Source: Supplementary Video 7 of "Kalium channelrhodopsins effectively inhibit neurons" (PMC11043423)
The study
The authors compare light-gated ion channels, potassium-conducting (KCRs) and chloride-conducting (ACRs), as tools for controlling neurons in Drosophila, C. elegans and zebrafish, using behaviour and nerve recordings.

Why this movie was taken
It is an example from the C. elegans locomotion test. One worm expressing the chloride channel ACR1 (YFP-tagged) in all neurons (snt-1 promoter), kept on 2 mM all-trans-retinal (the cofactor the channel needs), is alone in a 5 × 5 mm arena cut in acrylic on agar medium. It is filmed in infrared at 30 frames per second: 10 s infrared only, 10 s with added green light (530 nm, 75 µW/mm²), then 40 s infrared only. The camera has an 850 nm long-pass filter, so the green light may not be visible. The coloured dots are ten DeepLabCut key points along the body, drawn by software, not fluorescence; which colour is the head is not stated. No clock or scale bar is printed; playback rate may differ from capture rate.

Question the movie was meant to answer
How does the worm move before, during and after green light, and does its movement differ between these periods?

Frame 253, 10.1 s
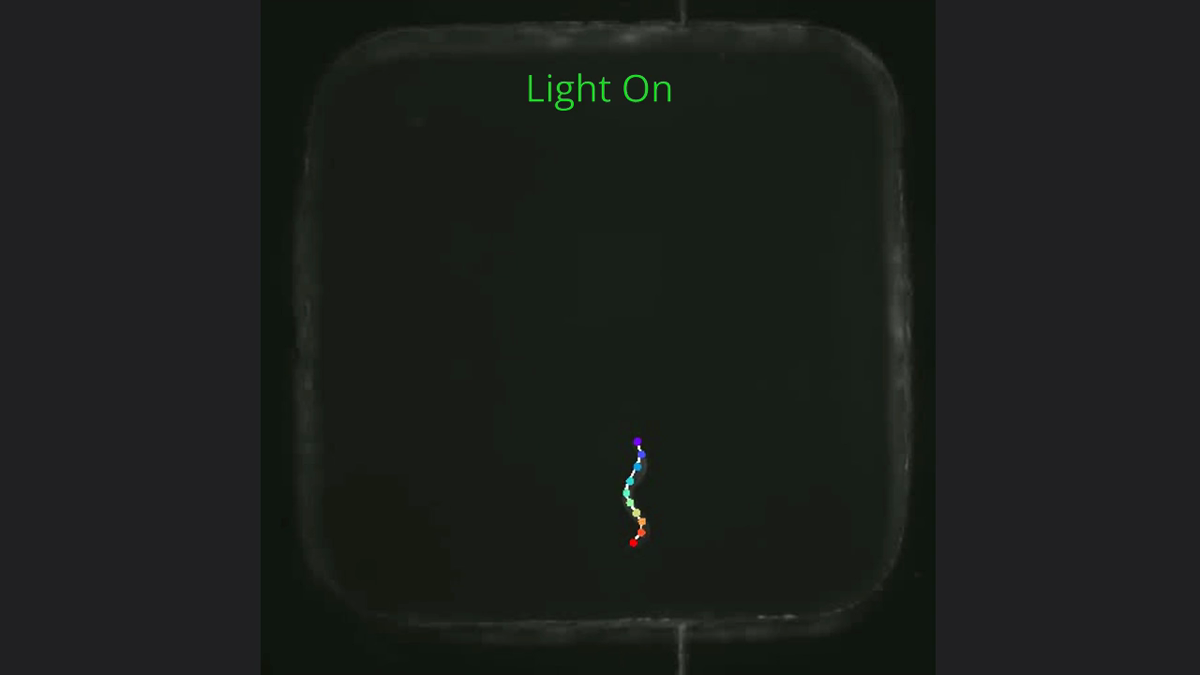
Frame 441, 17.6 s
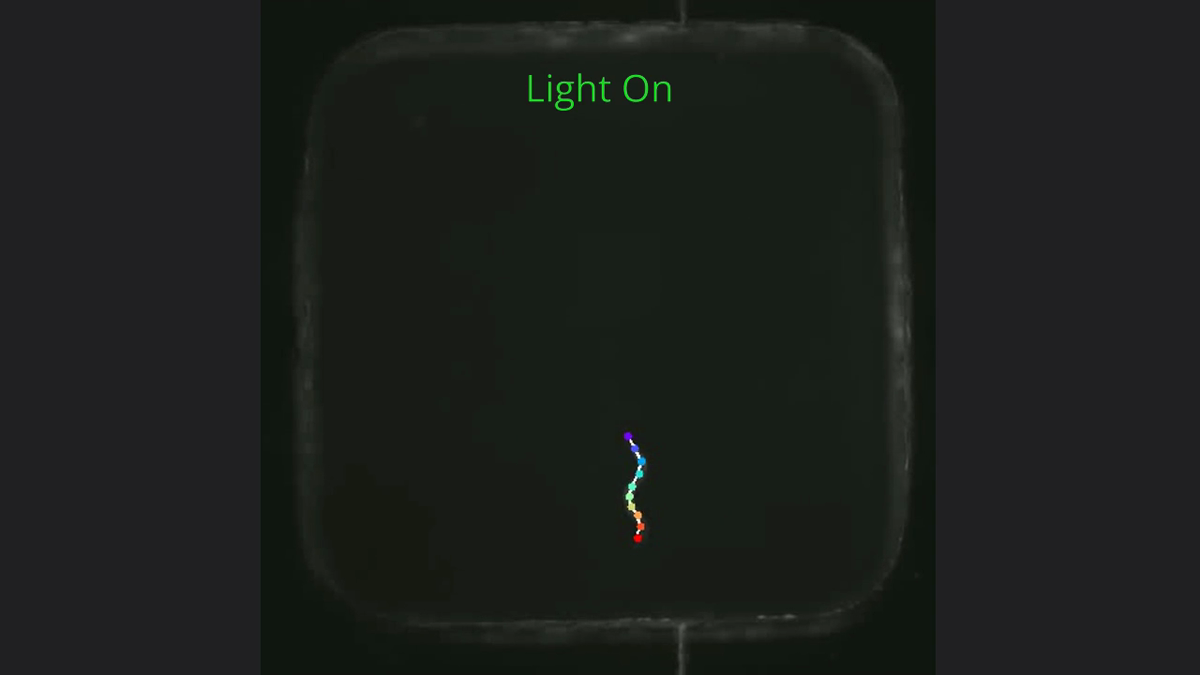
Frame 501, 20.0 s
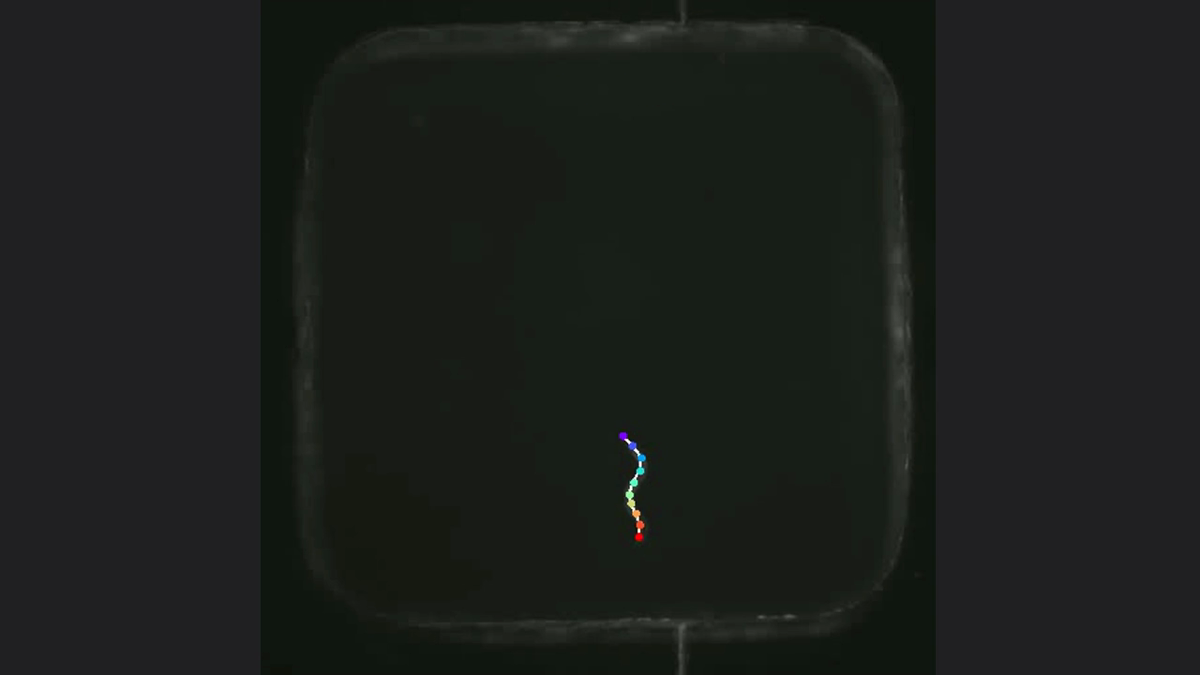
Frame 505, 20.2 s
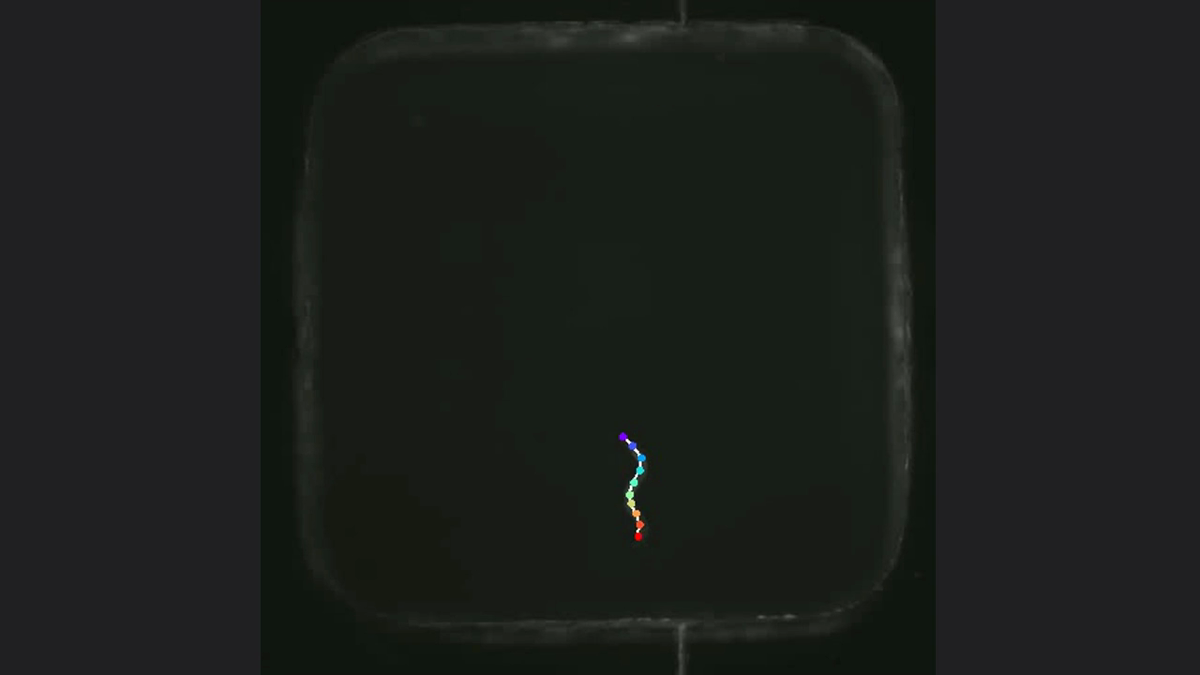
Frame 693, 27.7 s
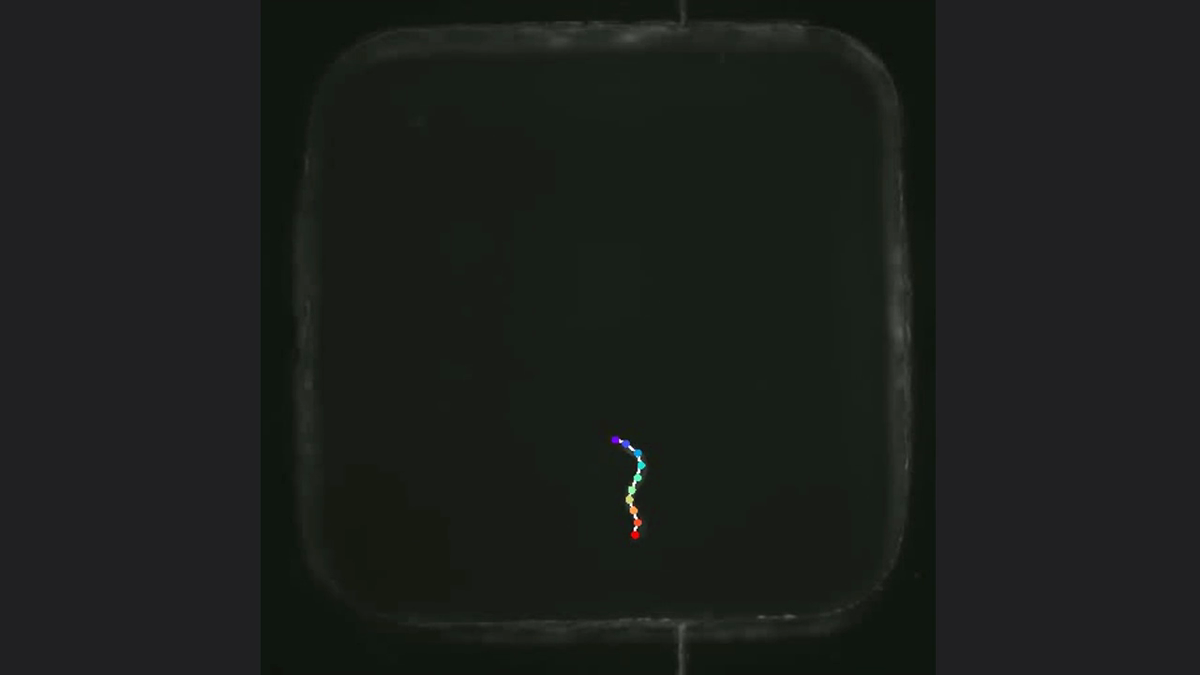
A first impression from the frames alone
The head bends slowly to one side through the light and past light-off, with no break in pace when the light ends. Seen: the tip moves to the same side in almost every sampled frame from about 12 s to 27.4 s, roughly 0.2 mm sideways in total. My rough close-up estimates give a similar rate during light and in the 7 s after it. It then swings back from about 28.9 s. Known: a head under normal control usually oscillates, and GtACR1-type channels close within a second or less. Inference: the drift looks like a slow variable that ignores channel closure. Candidates are a tonic dorsal-ventral imbalance in neck motor neurons, slow chloride redistribution that weakens GABA inhibition unequally, muscle creep, or a spontaneous quiet posture.

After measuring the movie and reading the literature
Silenced worm's head creeps sideways past light-off
In one worm whose nerve cells were being silenced by green light, the head did not freeze but crept sideways at about 10 micrometres per second with no clear change in sideways rate when the light ended, while the whole body also inched forward, so this is probably leftover slow crawling and late recovery.

This rests on one ACR1 worm and one light-off event. The tests that would decide the cause cannot be run here: retinal-free and wild-type worms, replicate ACR1 worms, and neuron or muscle recordings. Neither of the two other worm movies, both with potassium channels, repeats the drift.

The worm slows sharply around the 'Light On' label but does not freeze. Violet is the head, because ordinary crawling goes violet-first. After about 2 s of near-stillness the head tip moves to one side, quickly at 12-13 s, then at about 10.7 um/s from 14 to 26.5 s. Its sideways rate is the same before and after the label goes off: 9.2±0.5 and 9.2±0.3 um/s in 6 s windows. The same test catches an abrupt restart in the KCR1-GS worm, so it can detect a break.

Four measurements go against an unbroken drift. The tip's full velocity turns by 4.3 um/s at light-off, and no time in the movie passes a strict no-change test. The short front bend angle slows from -3.6 to -0.6 deg/s, and the rear bend changes rate near 19 s. A label-free check of grey body pixels shows a left shift in light but hardly any after, though it is confounded by how much body is visible. So 'no break' holds for sideways tip position only.

Nor is the movement confined to the head. The tail loses its bend, and the body advances about 77 um while its curvature pattern shifts back about 95 um from 12 to 20 s. That resembles very slow forward crawling. My preferred reading, at about even odds, is incomplete silencing and slow recovery, with the head partway through a stretched undulation. Pure elastic straightening is unlikely because front curvature grows. A tonic neck imbalance, a spontaneous quiet state and tracking error after 20 s remain possible. The actual light state cannot be seen, only its label.

The paper plots centroid speed and describes this worm as stationary in light and crawling shortly after; I found no head posture. Its fly-larva supplement reports slower spike recovery with ACR than KCR after brief light. The nearest paper I opened, on pan-neuronal Arch, already describes residual movement in light and recovery delayed up to 15 s (PMC3357435); ACR1 worms elsewhere recovered within 1 s (PMC6536681). What is left as new is one measured example, useful mainly as a caution that centroid speed hides posture change.

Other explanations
1) Late network restart with an asymmetric tonic neck state (channel tail, chloride load or inertia). For: no clear sideways step; front bend grows away from straight (longer angle +20 to -60 deg). Against: tail and body move too; 2-D velocity and rear bend do change near light-off; no physiology. About 0.12. 2) Passive elastic or muscle creep. For: saturating short-segment angle, falling rear curvature, decaying drift in SV9. Against: front curvature grows; tip speed does not decay. About 0.13. 3) Spontaneous quiet posture. For: mid-body was nearly still (3.5 um/s) at 3-5.4 s before light. Against: the head then moved at 64 um/s, about six times faster than the later drift, and slowing coincides with light-on in 3 of 3 worm movies. About 0.15. 4) Tracker or display artefact. For: hops from 22.5 s; 5% test error; grey-pixel check gives little movement after 20 s. Against: the same grey check shifts left in light; the tip moves only 0-6 um per second at 30-35 s in motionless SV9. About 0.1, mainly for the part after 20 s.

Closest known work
Nearest: PMC3357435 (opened by passages), pan-neuronal Arch: during 30 s light some worms moved without forward or backward locomotion, and 83% (n=60) had delayed recovery, resuming within 15 s. Same: residual movement and late recovery under pan-neuronal silencing. Different: proton pump, longer light, no head-bend trace in the passages read. PMC6536681 (opened by passages), GtACR1/2 in worm neurons: immediate paralysis, recovery within 1.0 s. Same tool and animal; this worm is slower to recover. PMC8560089 (opened by passages), 0.1 s NpHR inhibition of head muscles: the head straightens, then in some phases continues the previous bend. Different cells and time scale. Not opened, seen as search results only: PMC6736843, PMC5794093. Left as new: a measured, near-constant one-sided head drift with ACR1 across the light-off label, in one worm.

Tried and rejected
First tracking script printed nothing; rewritten. Head-only drift: rejected, tail and mid-body move too. Passive straightening as sole cause: unlikely, front curvature grows. 'No break in any sense': rejected; the 2-D tip velocity, short front angle, rear bend and label-free pixels all change near light-off. Step in sideways tip rate at light-off: none found, while the same test shows an abrupt restart in SV9. Grey-pixel test of the hops from 22.5 s: inconclusive. SV8 head/tail labels jump late in the movie, so those late numbers were not used.

